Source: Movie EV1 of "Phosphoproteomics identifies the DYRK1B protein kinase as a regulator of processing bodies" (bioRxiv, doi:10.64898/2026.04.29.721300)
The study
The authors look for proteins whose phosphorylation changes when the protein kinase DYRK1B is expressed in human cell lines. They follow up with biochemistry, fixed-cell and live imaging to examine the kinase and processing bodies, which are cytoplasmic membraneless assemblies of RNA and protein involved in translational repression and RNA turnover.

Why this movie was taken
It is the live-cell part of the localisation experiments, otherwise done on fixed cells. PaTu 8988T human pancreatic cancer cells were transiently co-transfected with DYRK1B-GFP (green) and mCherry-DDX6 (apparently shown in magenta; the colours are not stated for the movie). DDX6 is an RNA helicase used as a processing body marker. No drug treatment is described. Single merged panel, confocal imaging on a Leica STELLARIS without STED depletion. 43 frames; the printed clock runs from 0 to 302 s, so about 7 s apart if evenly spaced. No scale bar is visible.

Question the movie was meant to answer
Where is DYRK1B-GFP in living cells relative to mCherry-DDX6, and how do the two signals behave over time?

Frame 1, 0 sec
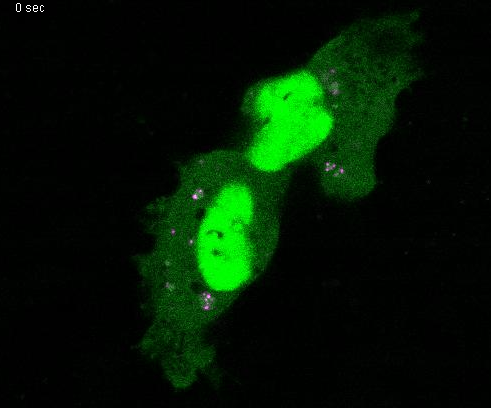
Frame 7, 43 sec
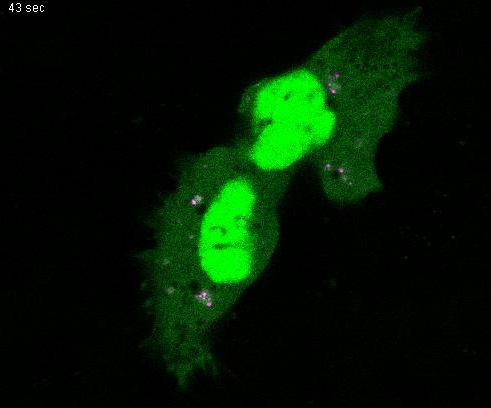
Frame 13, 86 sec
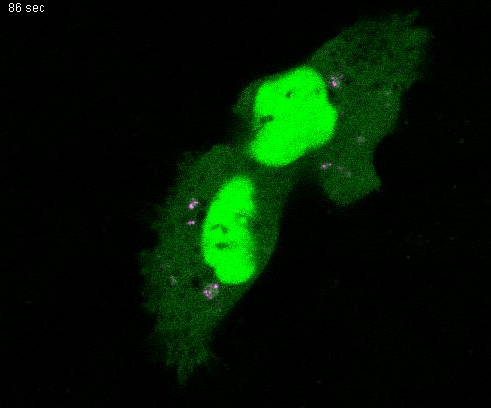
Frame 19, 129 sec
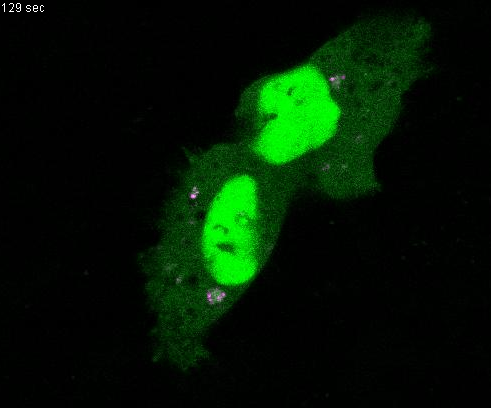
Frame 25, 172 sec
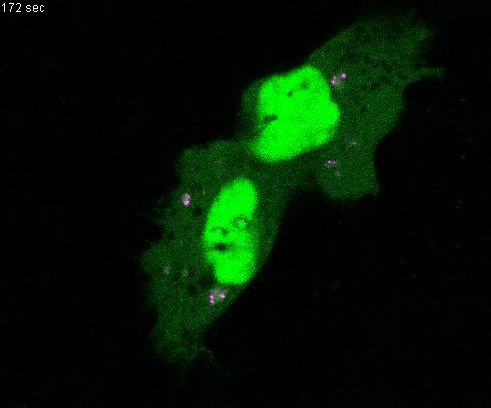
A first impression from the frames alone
Cytoplasmic DYRK1B stays enriched with DDX6 assemblies while they drift, stretch and regroup. Seen: pale areas with both signals stay joined to DDX6 spots through five minutes. In the lower cell's upper cluster they do so while it travels from beside the nucleus toward the cell margin (frames 13-43). Most kinase remains nuclear. Inference: a small cytoplasmic pool of a mainly nuclear kinase is physically associated with RNA-protein condensates, which would place it near translational repression and decay factors. The movie cannot show whether it is exchanging, active or aggregated.

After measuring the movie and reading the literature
DYRK1B kinase rides along with DDX6 bodies
In the two living cancer cells filmed, a small cytoplasmic share of a mostly nuclear kinase stays concentrated at clusters of an RNA-body marker for five minutes, even as clusters move and change shape, which is what the authors themselves report from this movie.

The claim kept: in 2 of 2 filmed cells, DYRK1B-GFP is enriched at 3 of 3 main DDX6 clusters in 43 of 43 frames. The movie has no GFP-only, kinase-dead, inhibitor, FRAP or stress-granule control, so why it is enriched, and whether it binds there, cannot be tested in it.

DYRK1B is a largely nuclear kinase, and the movie asks whether its cytoplasmic part keeps company with DDX6, a processing body marker. Both cells hold clusters of bright DDX6 spots set in paler areas with both signals. The file needs care: red and green noise are correlated in plain cytoplasm, the mark of colour compression, which can whiten a magenta spot with no real green. Area averages answer this. Green at DDX6 objects is 1.40 times local cytoplasm, against 1.02 in a compression simulation and 1.01 at random positions. Of 18 tracks lasting five frames or more, 17 are enriched; 9 of 45 briefer ones are not.

Green also moves with DDX6. Places that DDX6 has left fall to 1.03 after twenty frames. Followed blind to red, green matches red steps in the lower cell's two clusters (correlations 0.98 and 0.86) but not in the upper cell's (0.26), which lies against a saturated nucleus. So co-movement is independently shown for 2 of 3. One cluster, the lower cell's upper one, goes from 17 to 42 pixels from the nucleus between frames 13 and 43, indirectly, keeping its ratio. The lower cluster dims in both colours around frame 33 and returns, more like focus than biology.

Bleed-through would give a fixed green-to-red ratio; tracked objects range from about 0.9 to 0.24. 'Physically associated' is beyond the movie. The paper supplies co-immunoprecipitation, endogenous kinase at bodies and a fixed pEGFP control. Closeness to repression and decay factors is inference; effects were not tested. Aggregated overexpressed kinase remains a rival, because mutant GFP-DYRK1B forms perinuclear insoluble puncta, as do P-bodies docked on stress-granule-like material.

It is not new. The preprint says of this movie that GFP puncta co-localised with mCherry-DDX6 and showed similar dynamic behaviour, as does the journal version, PMC13615683. Figures 4, 5, 6, EV2 and EV3 were opened; none plots the movie. What remains is quantification and a weak lead that some pale bodies hold relatively more kinase; other dim bodies do not. Two cells in one compressed merge: I score it low.

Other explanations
1. Compression colour mixing: real here and able to whiten spots, but null 1.02 against 1.40. Under 3% as whole account.
2. Bleed-through: unequal green/red ratios; red in nuclei 3.2 against 5.3 in cytoplasm. About 3%.
3. GFP-tag or volume effect: no live control. Fixed pEGFP in HeLa (Fig. EV3F) has no DDX6-specific peak. About 4%.
4. Misfolded, overexpressed kinase gathered near the nucleus with DDX6: GFP-DYRK1B H90P and R102C form perinuclear puncta; about 10% of wild type is insoluble (PMC5526990). Against: immunoprecipitates and endogenous kinase at bodies. Not testable here; about 12% as main cause.
5. Stress-granule-like area with docked P-bodies: clusters are pale areas with bright DDX6 spots; docking is known, and DDX6 enters stress granules in some cells (PMC10978804). No marker; about 20% for part of the clusters, compatible with the main explanation.
6. Lysosomal or autofluorescent bodies: the area outside the two cells has no comparable spots (smoothed red at most 12.8), but no untransfected cell is visible to serve as a control. About 4%.

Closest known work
PMC13615683 (opened, passages): journal version of the source; same movie and claim. What is left as new is only my quantification and a weak lead on unequal ratios.
PMC5526990 (opened, passages): wild-type GFP-DYRK1B nuclear, mutants in perinuclear insoluble aggregates; no DDX6 in passages read; basis of the aggregate rival.
PMC10978804 (opened, passages): P-bodies dock on stress granules and DDX6 limits this; same look possible, no DYRK1B in passages read.
PMC8097338 (opened, passages): DYRK3 partitions into stress granules when Hsp90 is inhibited; different kinase and granule.
PMC4296509 (search result only): MBK-2/DYRK phosphorylates MEG proteins and promotes P granule disassembly in C. elegans.

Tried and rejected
First compression null spoiled near the nuclear edge (upper tail 1.40); replaced by locally matched backgrounds. Suspected selective kinase loss from the lower cluster after frame 28: red falls and returns too, green/red sums stay 0.41-0.62, not claimed. Late fall of green/red in the moving cluster (0.27, frames 36-43): probably a 12 px disc beside the thin cell margin; core ratio stays near 1.36, but this was not separately tested. Co-movement by blind green tracking fails for the upper cell cluster (0.26). Median channel offset under half a pixel. An earlier tracking counted pale bodies in overlapping tracks; relinked in a check. A very green-poor spot (0.02) was seen in 2 frames only and is not used. Rings and single-pixel overlap not interpreted.

